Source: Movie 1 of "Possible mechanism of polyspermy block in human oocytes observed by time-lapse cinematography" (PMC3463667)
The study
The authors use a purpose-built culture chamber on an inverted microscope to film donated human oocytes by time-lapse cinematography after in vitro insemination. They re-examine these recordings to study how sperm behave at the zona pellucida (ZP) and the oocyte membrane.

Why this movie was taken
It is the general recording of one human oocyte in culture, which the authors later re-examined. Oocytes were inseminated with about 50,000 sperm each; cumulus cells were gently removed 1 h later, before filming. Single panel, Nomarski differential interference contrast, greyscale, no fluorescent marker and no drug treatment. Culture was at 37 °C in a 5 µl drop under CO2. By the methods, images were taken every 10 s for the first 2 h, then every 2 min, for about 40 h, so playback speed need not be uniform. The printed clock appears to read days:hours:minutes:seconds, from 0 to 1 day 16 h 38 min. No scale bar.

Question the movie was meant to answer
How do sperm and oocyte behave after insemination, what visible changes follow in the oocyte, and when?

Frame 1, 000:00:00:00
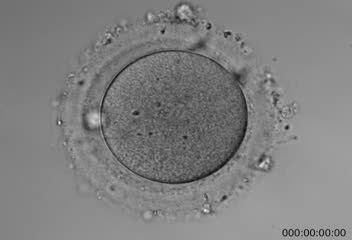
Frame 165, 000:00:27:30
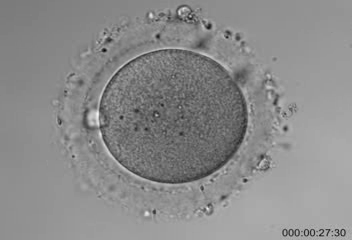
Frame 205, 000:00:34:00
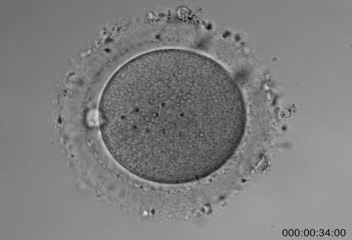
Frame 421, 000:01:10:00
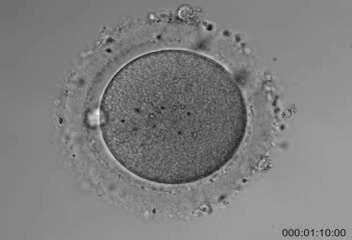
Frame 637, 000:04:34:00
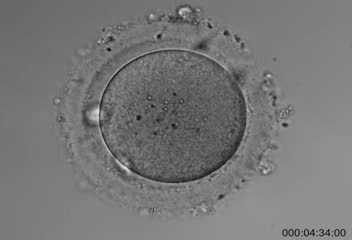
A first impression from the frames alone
A following sperm stops in the zona within about a minute of the leading sperm meeting the oolemma on the far side. Seen: the following head moves inward at about 0.6 µm/min until about 0:32, then stays put for the rest of the recording. The leading head meets the oolemma at about 0:31, more than 100 µm away. Known: zona hardening by cortical granule enzymes is usually measured over tens of minutes. Inference: the oocyte may send a very fast, long-range signal (calcium wave, zinc, ion or pH change, early exocytosis, a mechanical change in the zona) that arrests sperm already inside the zona, perhaps by stopping their motility rather than hardening the matrix. One coincidence does not prove a cause.

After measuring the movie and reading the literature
Second sperm stops in egg coat after contact
In a film of one human egg, a second sperm in the egg coat stops for good about 100 seconds after the first sperm touches the egg on the far side; the stop is the source paper's own headline result, but the 10 second delay it claims is not seen in this egg, and whether contact causes the stop is untested.

What cannot be decided comes first. These films contain no egg without leader contact, no blocked fusion, no second moving follower and no calcium or zinc signal. So whether contact causes the arrest is untested.

What is seen: a human egg must admit one sperm, and here two are in the egg coat (zona) at once, a leader at the lower pole and a follower on the upper left flank, about 120 µm from where the leader lands. After drift correction the follower moves at about 0.7 px/min (roughly 0.57 µm/min, assuming a 115 µm oocyte) and then stays within 0.15 px noise to the end of tracking.

The timing needs correcting. The leader touches the membrane at 31:00-31:30. The follower stops at 32.5-33.0 min in the main movie, and at 1950 s in Movie 2 of the same oocyte, about 100 s after the stated contact (95% +85 to +110 s); a stop at +10 s fits much worse. The extra travel is only about 1 px, and fits on distance to the membrane alone are looser (32.3-36.1 min). The path is not simply inward: projected distance to the membrane shrinks by about 3 px net, so most of the visible travel is sideways or through focus.

Across oocytes: a stop within about 2 min of contact is datable in 2 of 3. In oocyte 3 the best-fit stop is at -40 s, before contact, although slow motion until +120 s means a stop just after contact is not excluded. In oocyte 2 the follower blurs on refocusing and cannot be dated. A stop 0-10 s after contact is clearly shown in 0 of 3, a 100 s lag in 1 of 3.

This is the source paper's headline result. PMC3463667 reports arrest within 10 s in three oocytes, plots it in Fig 3 and proposes a fast zona block in Fig 4. Fig 3 has a single follower point after 1860 s for oocyte 1, too few to set the stop to 10 s. A later review repeats 'less than 10s' for humans (reference entry not seen). Live mouse work finds a penetration block of about 1 h; zinc sparks begin minutes after zona penetration.

My reading (inference): a real block in response to contact or fusion and an independent stop are about equally likely (40% each); focus and mechanical effects make up the rest. What is left as new is narrow: in the clearest oocyte, the 10 s delay is not borne out. Dense tracking of many zona sperm with calcium imaging, including fusion-blocked eggs, would test the cause.

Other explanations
(1) Independent stop: the follower meets resistance, tires or stops by chance (about 40%). For: other zona sperm sit still before and after contact; oocyte 3 has a best-fit stop before contact; the lags differ in sign. Against: both datable stops fall within 2 min of contact in recordings of about 30 min, but no proper null exists.
(2) Projection or focus: the head moves along the optical axis or is lost on refocus (about 10% for oocyte 1, higher for oocyte 2). For: bright-to-dark change early in oocyte 1; blur about 40 s before contact in Movie 3. Against in oocyte 1: contrast steady before and long after the stop.
(3) Mechanical coupling when the leader leaves the zona (about 10%). For: in oocyte 3 the stop lies near contact and zona exit. Against: in oocyte 1 the fast crossing starts about 1770 s, about 3 min before the stop.
(4) Signal acting within 10 s of contact, the paper's reading: came out against in oocyte 1, undecidable in oocyte 2. In oocyte 3 it is not excluded: the forced +10 s fit is only slightly worse (RSS 26.0 against 23.2, autocorrelated) and slow motion continues from 0 to +120 s (0.33±0.08 px/min).

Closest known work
Nearest: PMC3463667 (opened): same recording, same claim; differs only in timing (10 s claimed, about 100 s measured in 1 oocyte). Left as new: only this timing correction.
PMC9040664 (opened, passages): review saying the zona reaction in humans 'completes in less than 10s' (ref 239, entry not seen; probably the source paper), under 5 min in mouse. Same idea; relies on the 10 s figure.
PMC12894720 (opened, passages): live mouse fertilization; zona penetration block is gradual over about 1 h and slower than the fusion block. Same question, opposite speed, other species.
PMC7155028 (opened, passages): review of zona hardening; zinc sparks begin a few minutes after sperm penetration of the zona. Candidate mechanism; no follower arrest in the passages read.
PMC1712232 (not opened, abstract only): zona of fertilised human oocytes binds sperm but cannot be penetrated; end state, not a time course.

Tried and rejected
Stage drift as cause: registered drift at most 1.4 px, and neighbouring zona debris and surface sperm do not share the follower's track. Repeated frames: Movies 2-4 duplicate frames; only unique frames used. Inpainted overlays were blotchy and dropped for red-channel tracking. A search for other moving zona sperm found the leader and follower as clear movers; the rest is mostly surface debris and flicker, so no second follower served as control. Leader contact in Movies 2-4 was timed by eye, not fitted. Movie 3 tracking is poor (rms 1.07 px, jumps early and at refocus), and its post-contact drift (-0.11 px/min in y) is not clearly the sperm rather than focus or registration.

